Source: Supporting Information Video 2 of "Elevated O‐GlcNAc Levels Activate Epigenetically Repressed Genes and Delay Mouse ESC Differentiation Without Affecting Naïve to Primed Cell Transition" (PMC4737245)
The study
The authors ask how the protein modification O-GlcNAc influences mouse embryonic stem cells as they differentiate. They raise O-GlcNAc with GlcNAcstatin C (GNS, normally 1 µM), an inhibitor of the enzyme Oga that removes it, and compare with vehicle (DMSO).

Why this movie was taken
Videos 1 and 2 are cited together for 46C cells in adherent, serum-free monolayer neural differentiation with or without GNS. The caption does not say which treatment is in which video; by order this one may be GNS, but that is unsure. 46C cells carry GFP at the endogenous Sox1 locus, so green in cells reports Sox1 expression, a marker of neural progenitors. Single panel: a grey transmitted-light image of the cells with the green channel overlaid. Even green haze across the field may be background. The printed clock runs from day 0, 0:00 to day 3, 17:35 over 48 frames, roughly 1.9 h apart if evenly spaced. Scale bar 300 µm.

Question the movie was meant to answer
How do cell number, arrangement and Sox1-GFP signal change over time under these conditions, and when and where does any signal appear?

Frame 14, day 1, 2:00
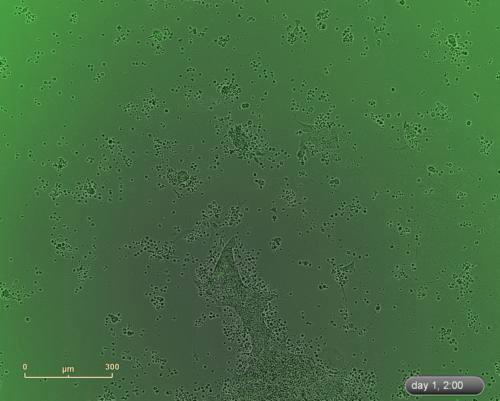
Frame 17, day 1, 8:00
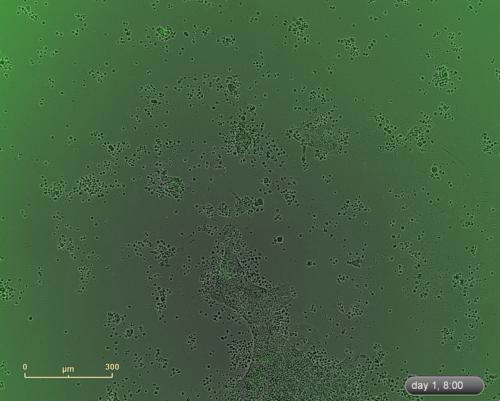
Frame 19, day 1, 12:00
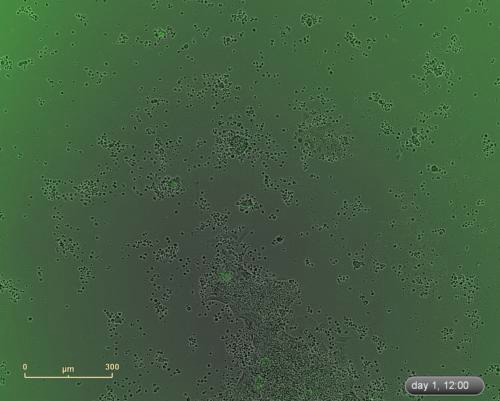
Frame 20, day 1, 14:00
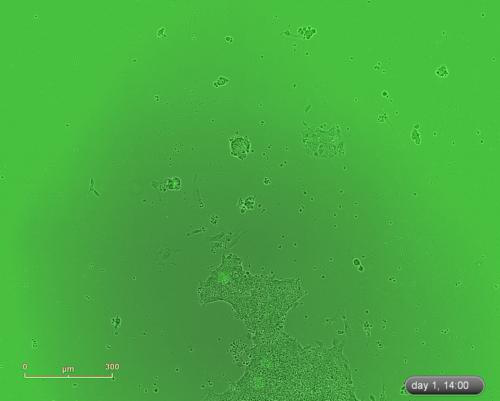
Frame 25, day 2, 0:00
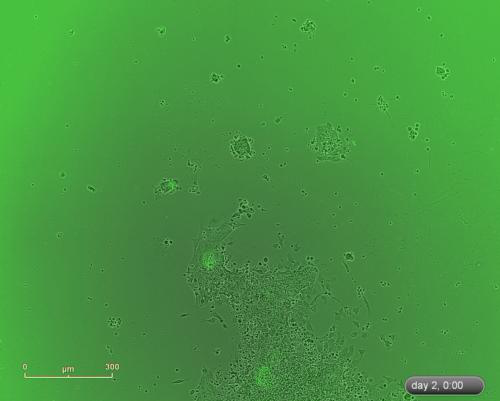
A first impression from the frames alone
The earliest Sox1 focus stays small while later foci expand manyfold. Seen: the wedge focus is among the first GFP patches. After day 2 it stays a compact patch of similar size in almost the same place, while the mid-sheet band appears later and becomes much larger, and the deep domain also expands strongly. The surrounding sheet grows about fourfold by 69.5 h according to the notes. Inference: if all positive cells divided and kept their GFP, this focus should have grown. Its cells may divide slowly, be lost, stack in depth, lose GFP at the margin, or be hemmed in by negative neighbours. Later domains may instead grow by recruitment. Early onset therefore does not predict domain size.

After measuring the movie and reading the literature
Early green patch grows slower, not static
In one movie, one of the first patches of stem cells to switch on a nerve-precursor gene did not stay the same size as reported but roughly tripled in area, about as much as the cell sheet around it, while two other patches, one of them almost as early, grew several times more.

What is missing comes first. There are no nuclear markers or depth, so division, recruitment, thickness, death and GFP loss cannot be separated. The comparison rests on one wedge focus in one field, and the second movie could not properly repeat it.

Sox1-GFP appears here as separate patches. The first reader proposed that one of the first stays small and still while later patches expand, so that early onset does not predict size.

The patches are real and grow at different rates, but the wedge is not constant. Its area rises from 373 px at 48 h to 1194 px at 89.6 h, and its integrated signal 4.5-fold. A local background ring, needing no haze model, agrees: about 79 to 133 µm across. It also moves about 115 µm between 48 and 66 h before settling. The sheet, by a rough mask cut by the frame, grows 3.1- to 3.8-fold over nine settings, with a fast then slow phase that the wedge roughly shares. The inference that the wedge 'should have grown' therefore falls away.

Other patches do outgrow it. At equal age the wedge is slowest of four domains at two thresholds, and ties with the satellite at the third. Late in the movie it grows only 1.4-fold, the least of six domains, which is what the first reader saw. Early after onset, however, the satellite is no faster. The wedge signal is unchanged across a tenfold haze jump, so display is not the cause.

The contrast is not early against late. The deep domain starts as two foci 4-6 h after the wedge and ends largest. A handful of patches, one cut by the frame, cannot establish or exclude a link between onset and size.

In Video 1 only 1 of 7 early foci could be followed cleanly; it grew 2.1-fold against 1.8-2.0-fold for its sheet. The others were lost, merged or split.

The simplest account is asynchronous local switching-on, with patches differing in recruitment, merging and brightening. Recruitment is untested: the mid band's 7 h area doubling favours it or threshold crossing, but its later 9-12 h doubling needs only division.

The paper reports only the positive fraction, and unchanged ESC proliferation and apoptosis under the inhibitor. PMC11385471 already shows SOX1 arising in colony sub-branches from common ancestors, so uneven patches are expected. What remains is a modest, corrected description of one field.

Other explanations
1. Wedge cells divide slowly, die or lose GFP (about 20%, causes not separable). For: only 1.4x in fr 36-46, the least of six domains. Against: integrated GFP still rises 1.7x then; the sheet slows equally (1.2-1.3x). The paper's Fig 1E-F shows no GNS effect on apoptosis or ESC proliferation, but not for patches in differentiation.

2. Growth hidden in depth (about 40% as a contributor, not exclusive). For: compact look; integrated GFP grows more than area. Against: no depth data; brightening gives the same.

3. Containment by negative neighbours (about 10%). For: ringed by GFP-negative sheet. Against: the outline expands and moves.

4. Display or haze artefact (about 5%). Against: signal unchanged across a tenfold haze jump; annulus agrees. Onset areas of the mid band are threshold-sensitive.

5. Early onset predicts small size (about 5%). Against: deep is nearly as early and becomes largest. Too few patches to prove the opposite either.

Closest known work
Nearest: PMC11385471 (passages opened). Same: in tracked mouse ESCs SOX1 arises in only some sub-branches of a colony, most likely from a common 'Decision Cell' ancestor, which would give separate patches; SOX1+ and SOX1- lifetimes are 8.9 and 8.5 h. Differs: retinoic acid, about 2 days, lineages rather than patch areas, no O-GlcNAc. Left as new: only a patch-area comparison in one field.

PMC7328008 (passages opened): heterogeneous E2A and progressive neural commitment; no patch growth in the passages returned.

PMC2873938 (abstract only): FGF raises Sox1+ yield without enhancing Sox1+ proliferation; no spatial data.

PMC4737245 (source): fraction positive only.

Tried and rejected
- Size constancy of the wedge: rejected at three thresholds and by annulus. Half-maximum area is noisy but also rises, 172 to 572 px over fr 25-46.
- Wedge as unique earliest focus: not secure (top-left patch one frame earlier, deep foci 4-6 h later).
- Haze artefact: rejected.
- Satellite as a second slow early focus: its core stays small until fr 34 (99 to 175 px over fr 25-34), but its region then takes in dim neighbours (1955 px at fr 46), so its later growth is unreliable.
- Video 1 as a repeat of slow-versus-fast: failed, 1 of 7 foci cleanly followed.
- Sheet match as a mask artefact: ratio stays 3.1-3.8x over nine settings.
- Single-cell counting: not attempted; cells are about 3 px and unmarked.

